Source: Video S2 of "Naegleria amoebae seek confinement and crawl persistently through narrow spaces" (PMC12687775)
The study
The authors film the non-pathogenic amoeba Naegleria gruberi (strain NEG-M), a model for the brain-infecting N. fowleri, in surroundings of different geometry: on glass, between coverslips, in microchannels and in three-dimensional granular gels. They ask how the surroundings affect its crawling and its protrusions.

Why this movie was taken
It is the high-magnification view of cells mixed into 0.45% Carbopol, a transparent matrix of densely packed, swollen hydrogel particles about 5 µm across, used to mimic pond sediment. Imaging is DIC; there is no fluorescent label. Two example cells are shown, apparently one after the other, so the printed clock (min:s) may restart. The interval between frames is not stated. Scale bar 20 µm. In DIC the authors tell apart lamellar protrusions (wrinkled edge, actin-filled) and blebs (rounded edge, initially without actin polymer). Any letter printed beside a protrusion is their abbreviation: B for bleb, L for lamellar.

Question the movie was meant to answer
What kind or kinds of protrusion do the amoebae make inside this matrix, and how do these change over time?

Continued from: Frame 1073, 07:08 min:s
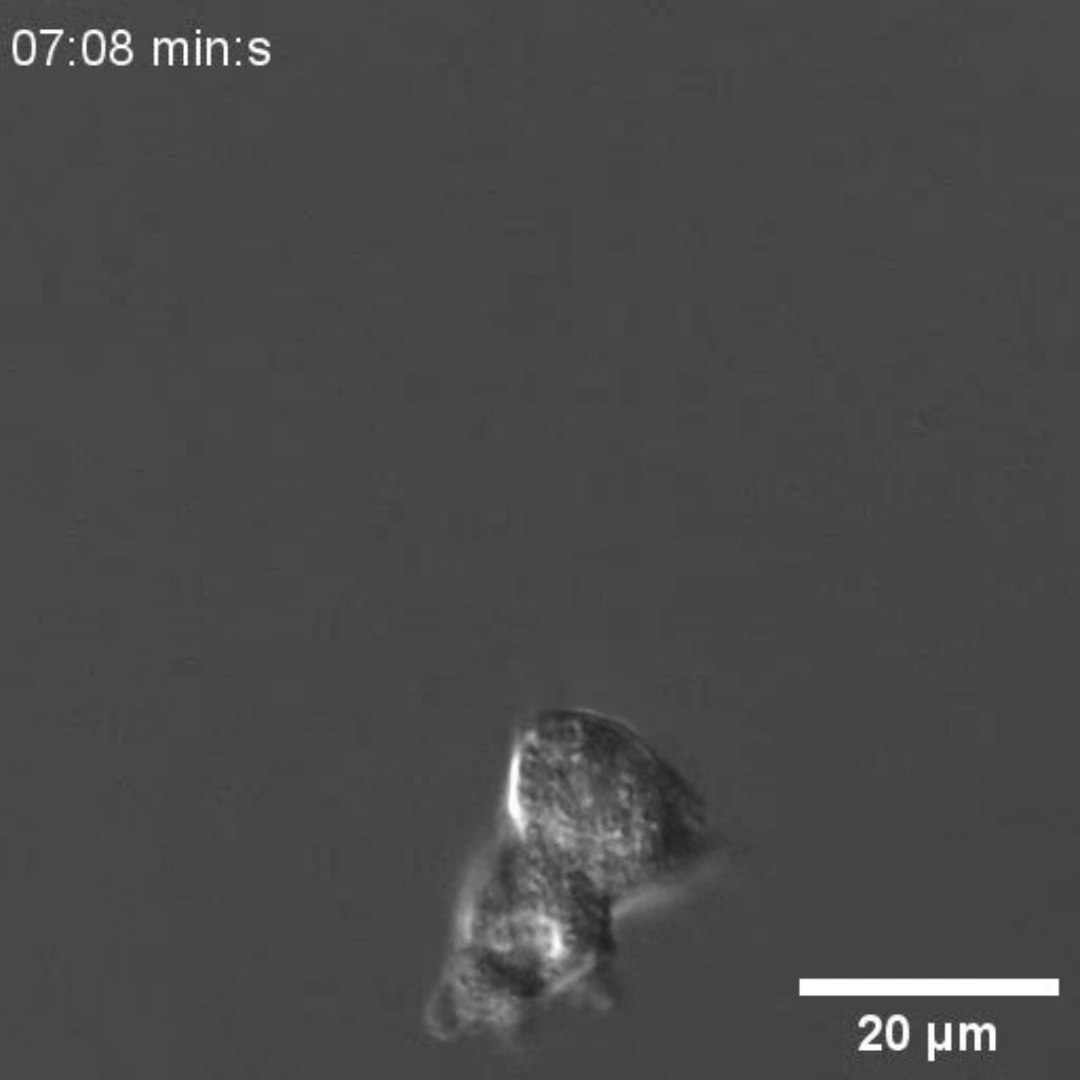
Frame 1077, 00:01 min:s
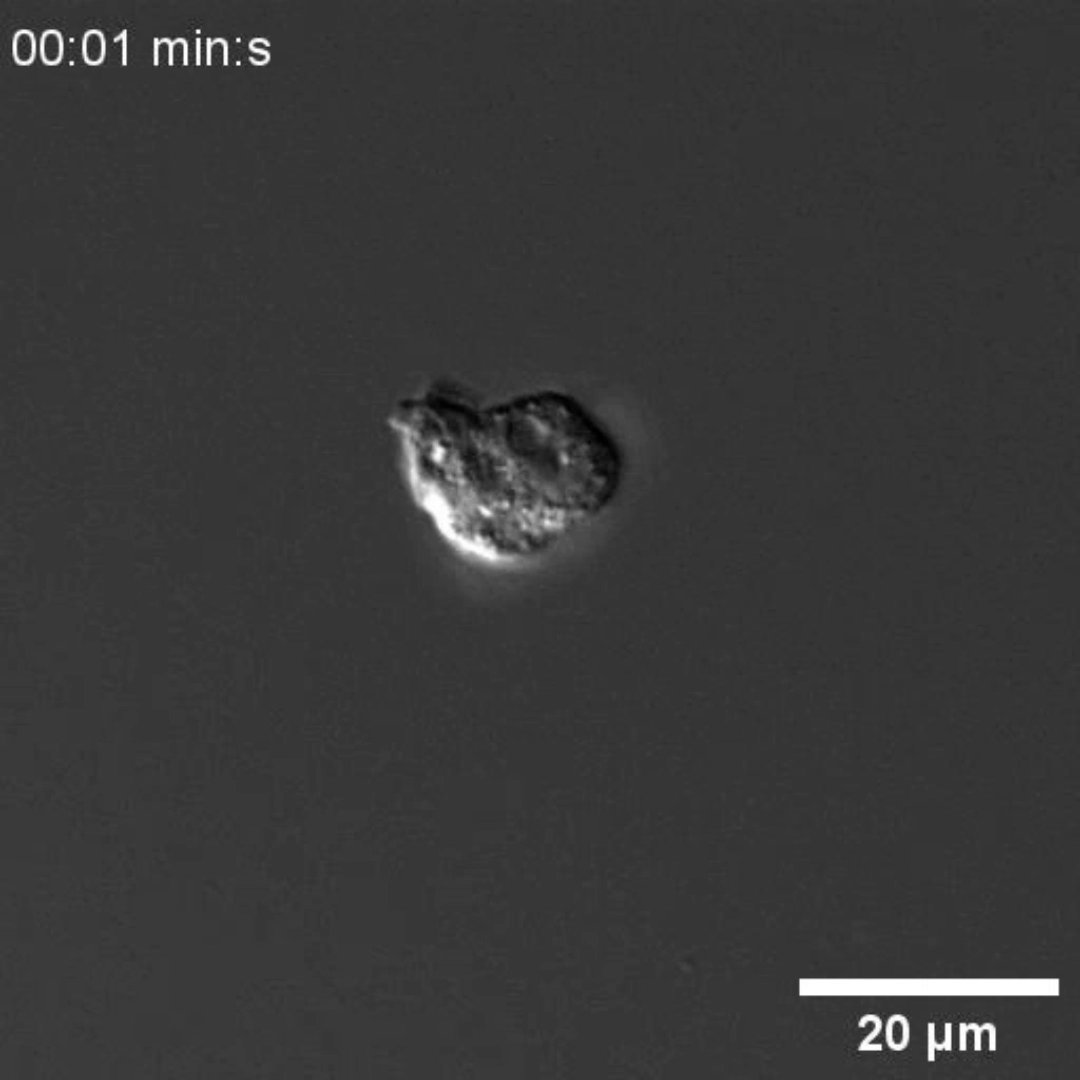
A second amoeba now takes over, and the clock restarts. The change from an elongated, branched cell to a compact one is therefore a difference between individuals, and the bleb at the first cell's tip cannot be followed further.

This amoeba is about 18 by 13 µm, with two granule-filled lobes meeting at a notch, probably where the cell wraps around a gel particle. It has no long trailing filament in this plane, so it may be less strongly tethered than the first cell, or simply less extended. A few ragged projections, 1–3 µm long, crowd one corner. They could be small actin-supported protrusions or a uroid-like rear, so the direction of travel is open. The opposite lobe is rounded but full of granules, so it is not evidently a fresh bleb. The smooth round body inside it could be the nucleus or a vacuole.

The outline barely changes over this first second, which sets a baseline for judging how quickly new protrusions form.

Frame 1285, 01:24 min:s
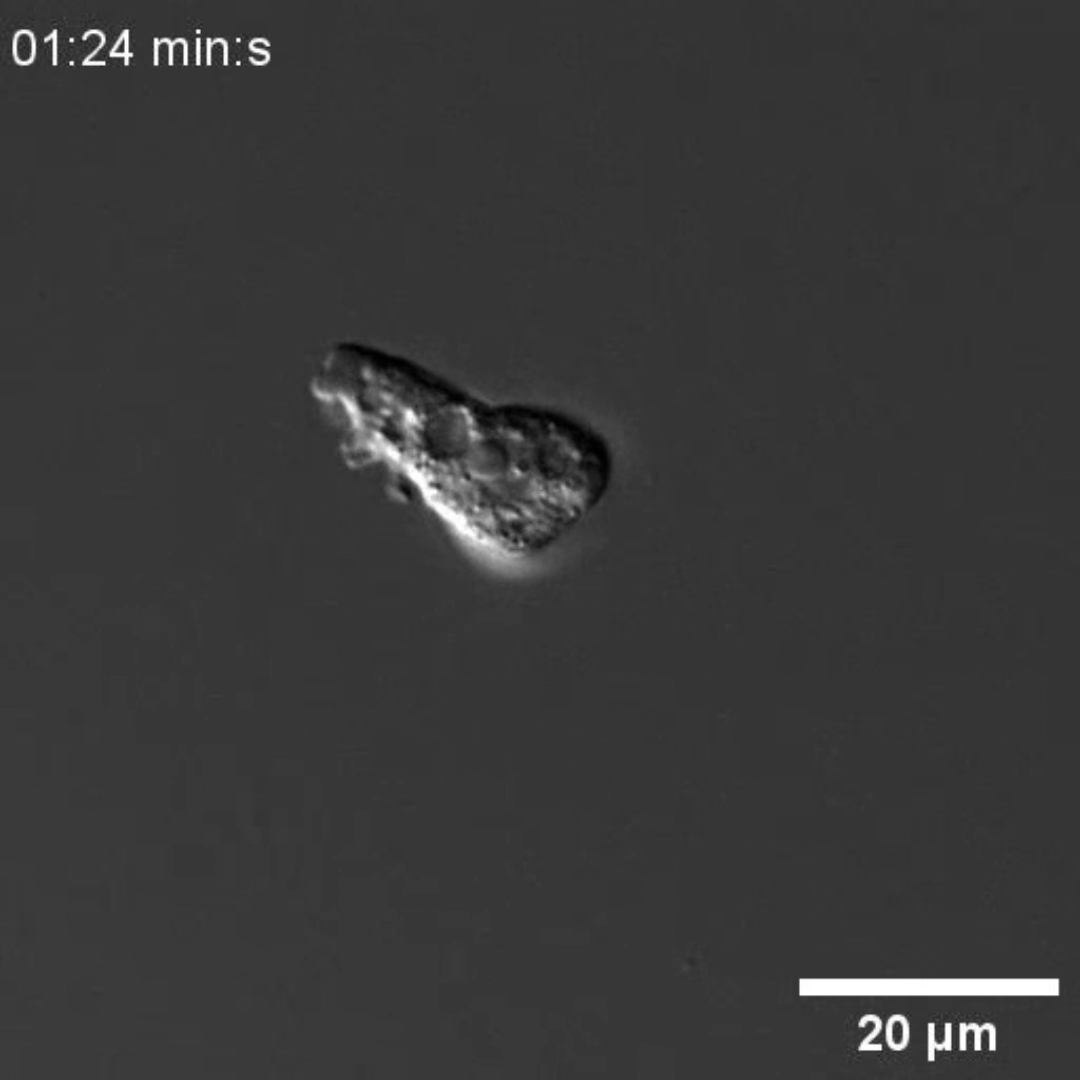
The amoeba makes a brief bleb on one side and then polarises toward its ragged corner, which settles the open direction of travel: that corner is a front, not a uroid. At 00:05–00:08, where the authors print B, a smooth, rounded bulge about 2 µm high pops from the opposite corner of the body in a few seconds. It then widens, fills with cytoplasm and is absorbed by about 00:55, fitting a bleb whose membrane is recaptured by a rebuilt cortex, although actin is not visible.

The front grows more slowly and for longer. Its tip extends about 6–7 µm (roughly 5 µm/min) while the rounded rear lobe advances only about 1 µm, so the cell lengthens to about 24 µm. The notch holds its place as granular cytoplasm fills the growing arm, fitting a gel particle pressed there. The tip is clear and forked at 00:15–00:20, looks knobbed and smooth at about 00:29, an unmarked bleb-like possibility, and is frayed from 00:42, with small flaps along one flank. Steady advance with a wrinkled edge favours actin-driven lamellar protrusion, probably aided by pressure from the rear. Bleb and lamella therefore occur in the same cell within the same minute, and only the latter becomes the route.

Three round bodies line up by 01:24; one may be the nucleus and the others vacuoles, but their identities are uncertain.

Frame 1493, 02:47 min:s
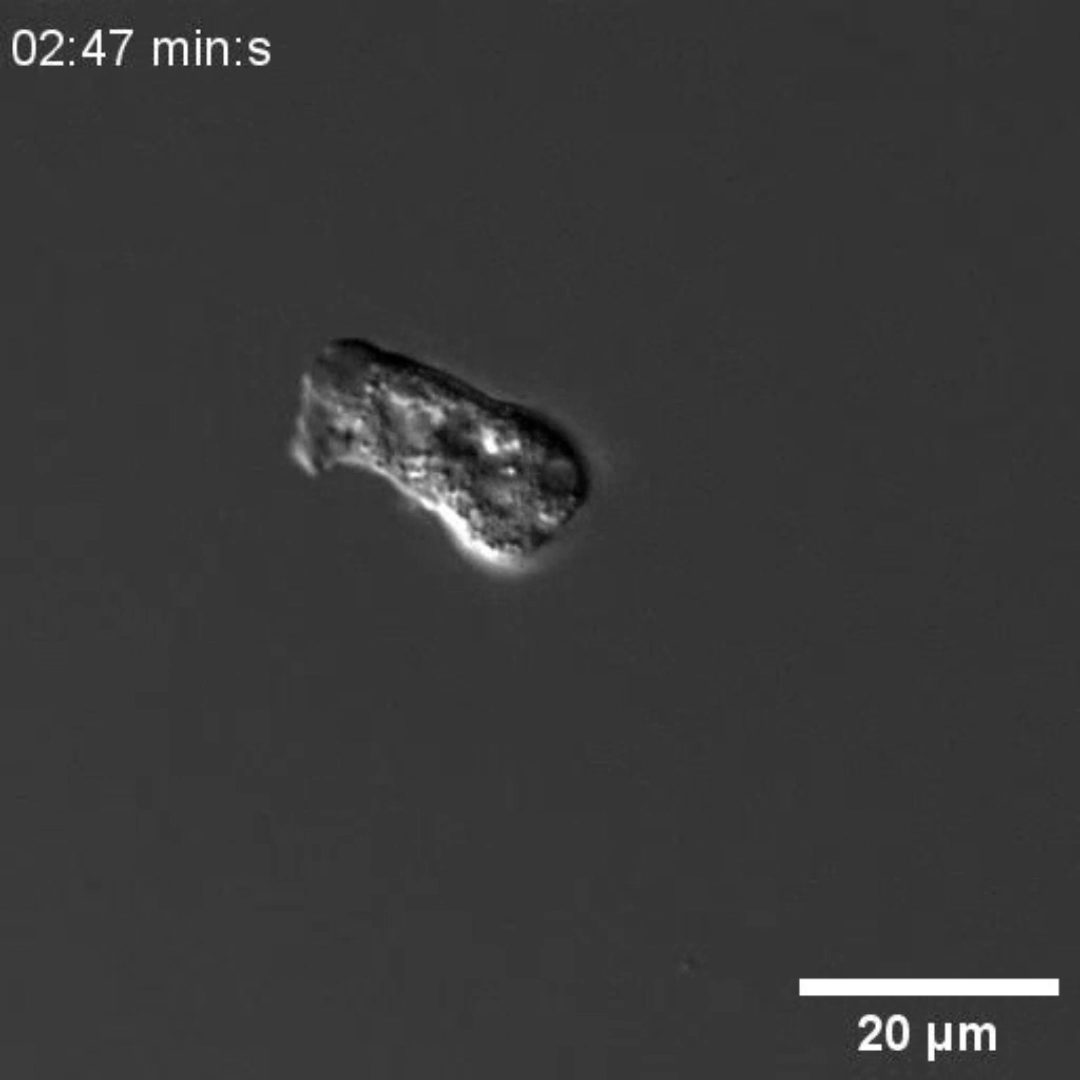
The amoeba now broadens its front instead of extending it, and its rear begins to follow. Leading edge and rear each advance only about 1.5–2 µm (just over 1 µm/min), while the front widens from about 5 to 10 µm, almost entirely toward one flank. The small flaps there merge into a single wrinkled sheet by 01:52, which the authors mark L, supporting the lamellar reading. By 02:06–02:19 a smoother, granule-poor zone lies behind its pointed edge, as expected if a dense actin network excludes organelles. The rim rounds briefly at 02:34 but is ragged and hooked at one corner by 02:47, so I see continual lamellar remodelling rather than a bleb.

The arm thickens and the notch flattens as granular cytoplasm moves forward, probably squeezed by rear contraction. The gel particle I inferred there may have been displaced, or the cell slid past it. The largest round body becomes indistinct by 02:06; vacuole emptying or a shift in depth could explain that.

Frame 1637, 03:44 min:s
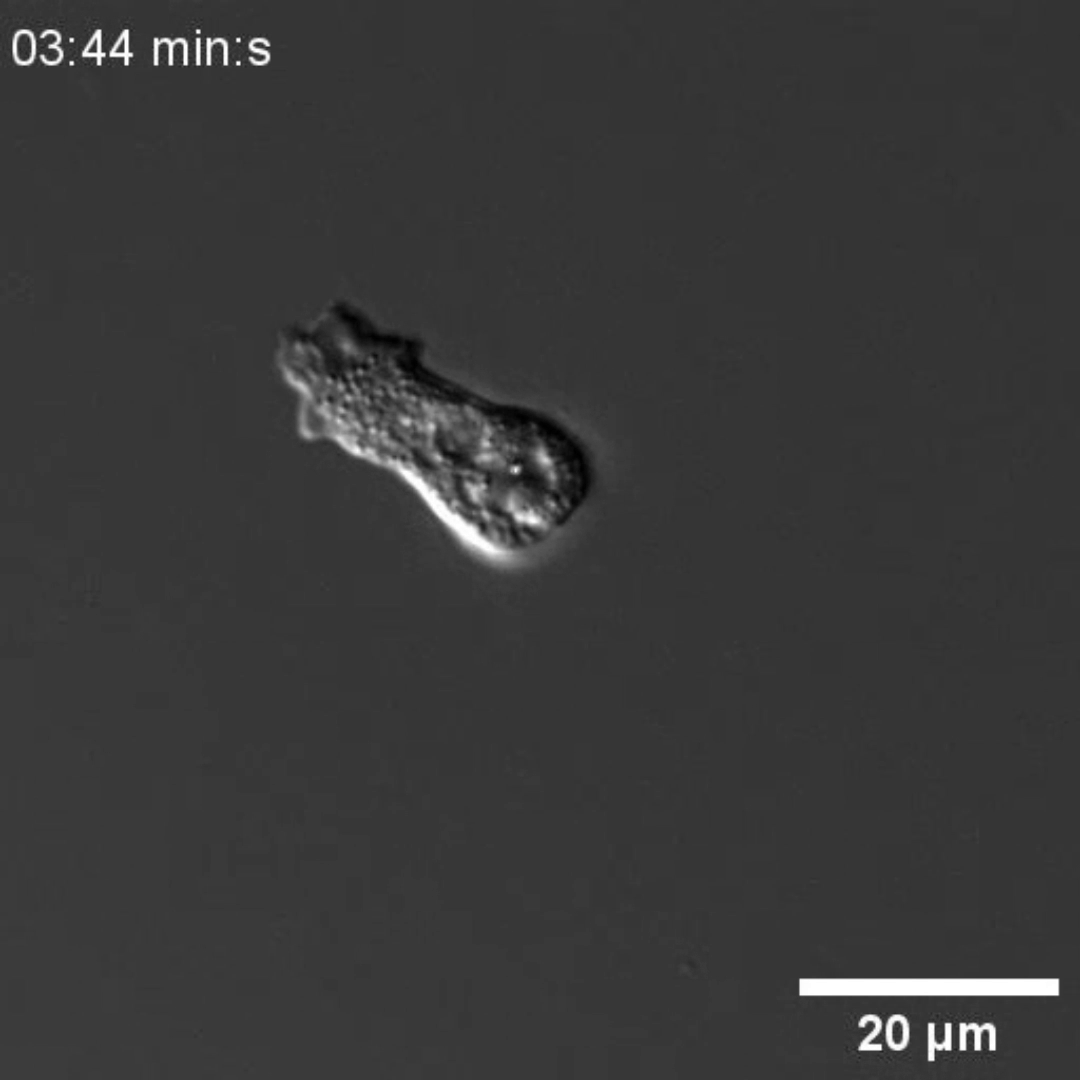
The amoeba rebuilds its front with a lamella at one corner and a bleb at the other, but gains little ground because its rear does not follow. From 03:06 a pointed, wrinkled sheet, marked L by the authors until 03:20, grows at the first corner, reaching about 3 µm by 03:16. A smooth, granule-poor zone again lies behind its edge, fitting a dense actin network. The L tip then holds while granular cytoplasm fills in behind it.

At the opposite front corner a thin spur gives way abruptly at 03:19–03:20: within about a second a smooth, clear, rounded lobe 3–4 µm across fills the space between spur and front, and the authors mark it B. Lamella and bleb thus stand side by side on one leading edge. The bleb does not lead the cell: it shrinks slowly to about 2 µm by 03:44, as expected if a new cortex forms beneath its membrane. By then the rest of the edge has broken into several lobes 1–2 µm wide, some rounded, whose slower growth among ragged neighbours favours lamellar remodelling.

A small hooked projection on the mid-flank, visible by 02:56, shrinks away by 03:44, another brief trial. The body's waist slims while the rear lobe stays wide, so cytoplasm probably still passes a constriction; that weakens my suggestion that the gel particle was displaced. A round body near the waist, clearest at 03:25–03:35, could be the nucleus or a vacuole.

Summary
*Naegleria* moves through this gel with both actin-type lamellar protrusions and blebs, sometimes side by side on one edge. It keeps some, withdraws others, and moves cytoplasm into the chosen route, probably by contracting its rear. Actin, myosin and pressure are inferred, since nothing is labelled; *Naegleria* has contractile actin networks and Myosin 2, whose role in crawling is still untested (PMC12139777).

The first amoeba extended ragged lobes while a tail filament anchored its rear (00:00–00:56). After the tail recoiled (about 01:09–01:37), its end pushed out again and blebbed (marked B, 03:02–03:05), while the body turned and drained into protrusions at another depth (02:19–04:51). The tail held from about 03:55 to 05:03, then was absorbed by 06:06. The front split into competing branches, including a lamella (L, 05:54–06:06). By 07:08 L had been drawn in and the body was flowing into a third lobe whose tip had blebbed (B, 06:53–06:58).

The second amoeba (clock restarted) made a short-lived bleb (B, 00:05–00:08) while polarising toward its ragged corner by 01:24. It broadened that front into a wrinkled sheet (L, 01:49–01:56) and rebuilt it with a lamella at one corner (L, 03:06–03:20) and a bleb at the other (B, 03:19–03:20). Its rear barely followed, so much of its protrusion became stretching and reshaping rather than travel.

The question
Both amoebae make both kinds of protrusion. Lamellae have angular, wrinkled edges, extend or are remodelled over tens of seconds, and are then filled with granules or withdrawn. Blebs are smooth, clear and rounded, and reach about 2–6 µm across within roughly 1–5 s. Their fates differ: the tail knobs are replaced by others, the blister on the first cell's third lobe fills with granules and buds a further clear cap, the second cell's first bleb is absorbed within about 50 s, and its last shrinks slowly. A single cell therefore combines the two, or changes from one to the other at a given place, within seconds to minutes. Blurred lobes, as at 03:42, cannot be classified, and two cells cannot show how common each type is.

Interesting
1. The first cell's tail alternates between anchor and bleb site: its tip stays fixed as the body leaves, recoils, then balloons and regrows. Blebbing there may report high rear tension, or a weak cortex. Anchoring and blebbing are fairly certain; the cause is a guess. Image labelled actin and myosin in the tail, and cut it by laser to see whether speed and blebbing change.

2. Large rear vacuoles vanish within about a second near 04:35 and 05:23, 48 s apart, fitting a contractile-vacuole cycle placed at the rear. The second collapse occurs in steady focus, so I am fairly sure of it; two intervals would be needed to call it regular, and one earlier loss near 02:50 does not fit a strict 48 s rhythm unless cycles were missed. Image a vacuole membrane marker in 3D, and change osmolarity to test whether the period shifts.

3. Branches compete, and the authors' lamella at 06:06 loses to a lobe that then blebs, whereas in the second cell the lamellar front outlasts the blebs. Protrusion type alone may therefore not decide the route; pore size, or competition for actin or cytoplasm, could. Withdrawal is clear; the cause is a guess. Film labelled actin with fluorescent gel particles in 3D, or offer branching channels of known widths.

